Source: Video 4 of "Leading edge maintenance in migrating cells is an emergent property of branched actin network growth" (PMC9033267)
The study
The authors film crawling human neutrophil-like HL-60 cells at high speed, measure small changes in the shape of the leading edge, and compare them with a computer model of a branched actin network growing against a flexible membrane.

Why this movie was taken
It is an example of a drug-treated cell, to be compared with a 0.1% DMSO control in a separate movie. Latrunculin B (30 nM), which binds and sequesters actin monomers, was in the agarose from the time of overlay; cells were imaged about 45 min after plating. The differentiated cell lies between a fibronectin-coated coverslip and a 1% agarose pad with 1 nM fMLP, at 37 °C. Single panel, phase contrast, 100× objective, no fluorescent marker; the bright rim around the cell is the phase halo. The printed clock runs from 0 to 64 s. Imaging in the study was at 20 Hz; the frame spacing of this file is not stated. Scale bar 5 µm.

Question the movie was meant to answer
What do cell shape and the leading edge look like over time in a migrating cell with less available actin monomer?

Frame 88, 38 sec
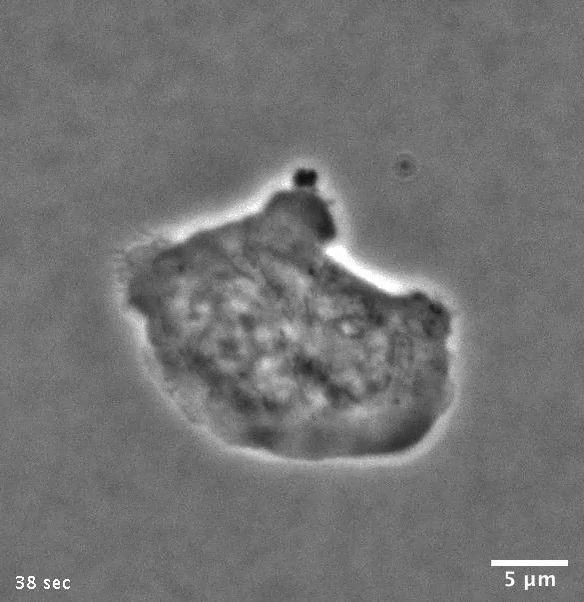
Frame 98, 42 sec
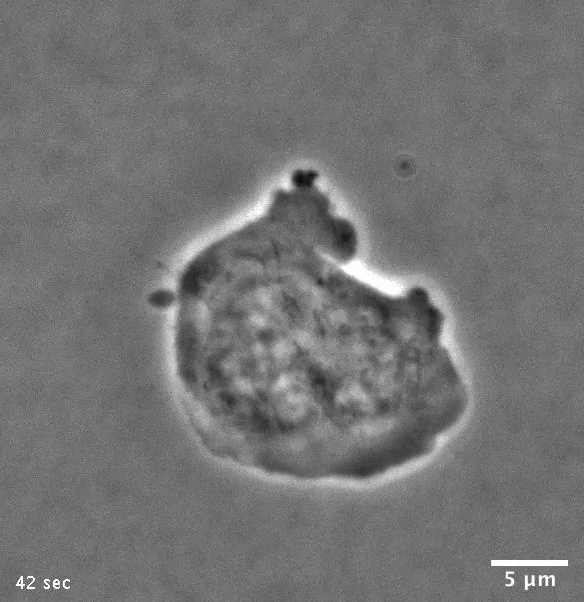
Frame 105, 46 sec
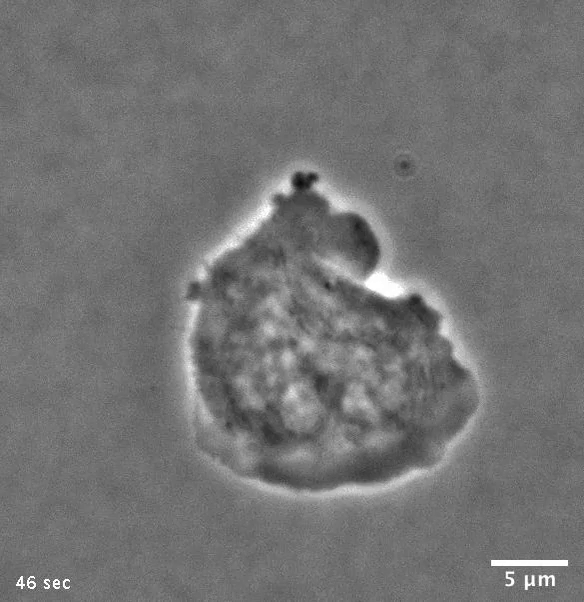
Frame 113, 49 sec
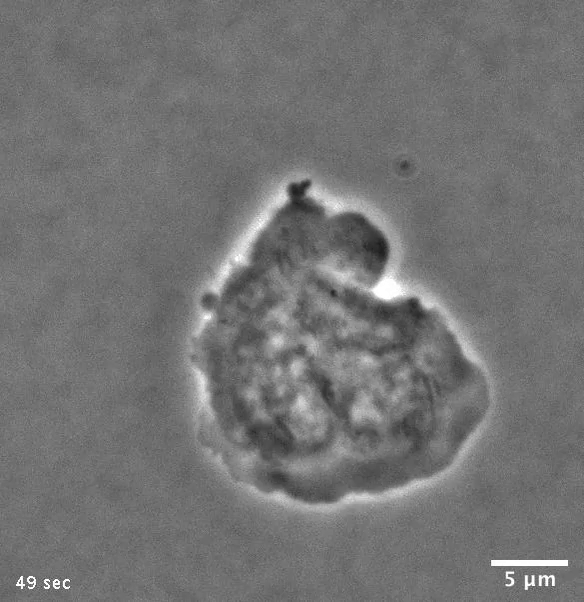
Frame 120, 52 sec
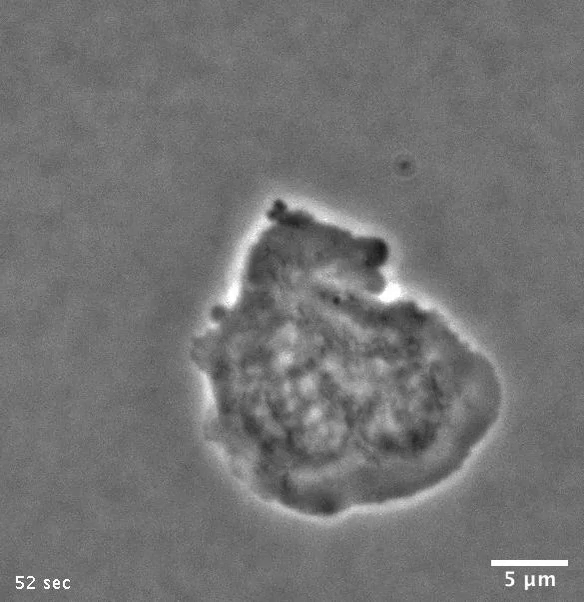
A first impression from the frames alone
A pinned uropod tip coincides with a large side swelling, and the tip's release coincides with the swelling's end. Seen: the terminal beads hold the same position relative to the fixed outside particle from about 37 to 46 s. Over that period the uropod side grows into a smooth dome with few granules. When the tip moves again at 48-49 s, the dome stops growing, and it is largely gone by 52 s. Inference: the tail may re-anchor briefly, so rear contraction raises pressure instead of moving the rear, and the pressure escapes through a weak patch of cortex. The lobe collapse on the other side, over about 34-46 s, could add displaced cytoplasm. Counter-evidence in the same movie: the second swelling (57-62 s) grows while the tip is moving, so pinning is not required.

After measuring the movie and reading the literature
Stalled cell tail coincides with side swelling, once
In one drug-treated crawling cell the tail stopped once, for about 11 seconds, while a bleb-like swelling grew beside it; but the left side of the cell collapsed over the same seconds and a second swelling grew while the tail was moving, so the stall cannot be called the cause.

The test that matters could not be run: there is 1 tail arrest in 1 latrunculin cell, and none in the DMSO or CK-666 cell, so no association can be tested, and nothing marks adhesion, actin or myosin. What could be tested spoke against a required link: of 2 uropod swellings in this cell, 1 grew during an arrest and 1 while the tail moved at 0.25-0.37 µm/s.

What is seen. The file holds 60 unique images about 1.1 s apart, and a fixed particle shows a still field. The bead-tipped tail moves at about 0.1-0.45 µm/s until about 32 s, falls to 0.01-0.06 µm/s for windows starting between 33 and 43 s, and is back at about 0.5 µm/s by 50 s. Meanwhile a knob already on the uropod side moves outward by 4.3 µm, with 10, 50 and 90 per cent at 37, 44 and 47 s. Its area peaks at about 50 s, at 15 µm² by hand and 9 µm² automatically.

Parts of the claim are too strong. Only 36-49 per cent of peak area exists at 44 s, and the fastest edge step (0.84 µm/s at 45.6 s) comes as the tip begins to creep. Growth continues past the start of release. At 52.8 s about 80 per cent of the area remains; the swelling is reshaped into an end-knob whose outer edge stays until about 56 s. A slow stretch at 0-3 s brought no swelling.

The cause is untested. The left lobe retracts with a 10-90 per cent interval of 34.1-47.3 s, after which the cell heads right. Swelling speed correlates as well with lobe retraction (0.52) as with tip speed (-0.58). One re-polarisation event could produce all three. The CK-666 cell makes rounded flank swellings without tail arrest.

The source cites this movie for enhanced bleb formation; Figure 3 plots only leading-edge fluctuations, and the reporting form held no match. The nearest paper I opened shows large rear blebs in Dictyostelium without formin A under agar; uropod flanks there are otherwise bleb-resistant. What remains as new is the timing of one swelling with one arrest in one cell.

Verdict: a real overlap, seen once, best read as a drug-favoured rear bleb during a turn. Low interest until many latrunculin cells are scored at 20 Hz with adhesion and cortical markers.

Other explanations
1. Tail re-anchoring drives the swelling (first reader), about 15-20 %. For: the tip stops about 2-4 s before clear outward movement of the edge; tip speed is negatively correlated with growth, slightly more so at 1-2 frames of delay (r = -0.66). Against: 1 event; half or more of the area comes after strict arrest; growth continues past release; the second swelling and the Video 6 swellings occur without arrest. A stopped tip may also mean lost pulling force; adhesion is not imaged.
2. Lobe collapse displaces cytoplasm into the uropod, about 10 % as the main cause, possibly a contributor. For: matching intervals; growth follows lobe retraction by about 2 frames at best (r = 0.70). Against: flow not measured; the front also advances and could take the volume.
3. Old uropod fold or actin-based side protrusion, about 10 %. For: slow growth from an existing knob; texture no smoother than the uropod neck. Against: round outline, one 0.84 µm/s step.
4. Artefact, below 2 %: repeats removed, particle still, outlines sharp.

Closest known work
Nearest, opened: PMC4598863. Dictyostelium lacking formin A, moving under agar, repeatedly form extensive blebs at the myosin-rich rear (19.7 against 5.7 µm², 13-fold more often), because the rear cortex is weak. Same: confinement, weakened actin, rear bleb of broadly similar area (here about 9-15 µm²). Differs: organism, mutation not drug, many blebs. Left as new: only the timing of one side swelling with one tail arrest, in one HL-60 cell.
PMC5532237 (opened): uropod flanks normally do not nucleate blebs in Dictyostelium; formin A mutants are the exception for the rear.
PMC3989058 (opened): review of pressure-driven blebs.
PMC2808253 (opened): T cells with disrupted microtubules lose the stable uropod and bleb via RhoA/ROCK.
PMC3808352 and PMC9630475 (opened): neutrophil uropod-retraction defects give elongated cells; returned passages describe no side bleb from a held tail.
PMC7028084 (opened; abstract): partial Arp2/3 loss causes blebbing in T cells.
PMC12140350 (opened, no match for rear blebs; abstract): confined neutrophils use bleb-based migration.

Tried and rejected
Tests the claim needs and that could not be run: association over many arrests and swellings (only 1 arrest available); adhesion, cortical actin, myosin and membrane imaging (phase contrast only); blebbistatin or low-adhesion comparison (no such movie); 20 Hz timing (file is about 1 Hz).
Run and not supportive: a swelling without arrest exists; growth correlates about equally with lobe retraction and tip speed; a slow-tip stretch at 0-3 s has no swelling.
Method failures: whole-cell segmentation missed the faint left lamella and the bright strip under the dome. The topmost-pixel tip tracker jumped to the second swelling after 56 s, so the beads were re-tracked. A first, oversized particle template caught the halo and was redone. Fixed-ray edge is unreliable early. The knob-edge detector returned the flank at 0-2 s. Automatic area at thresholds 105 and 115 is contaminated by the flank before about 42 s. My earlier statement that about two thirds of the area came after 44 s rested on hand tracing; the automatic measure gives about half.

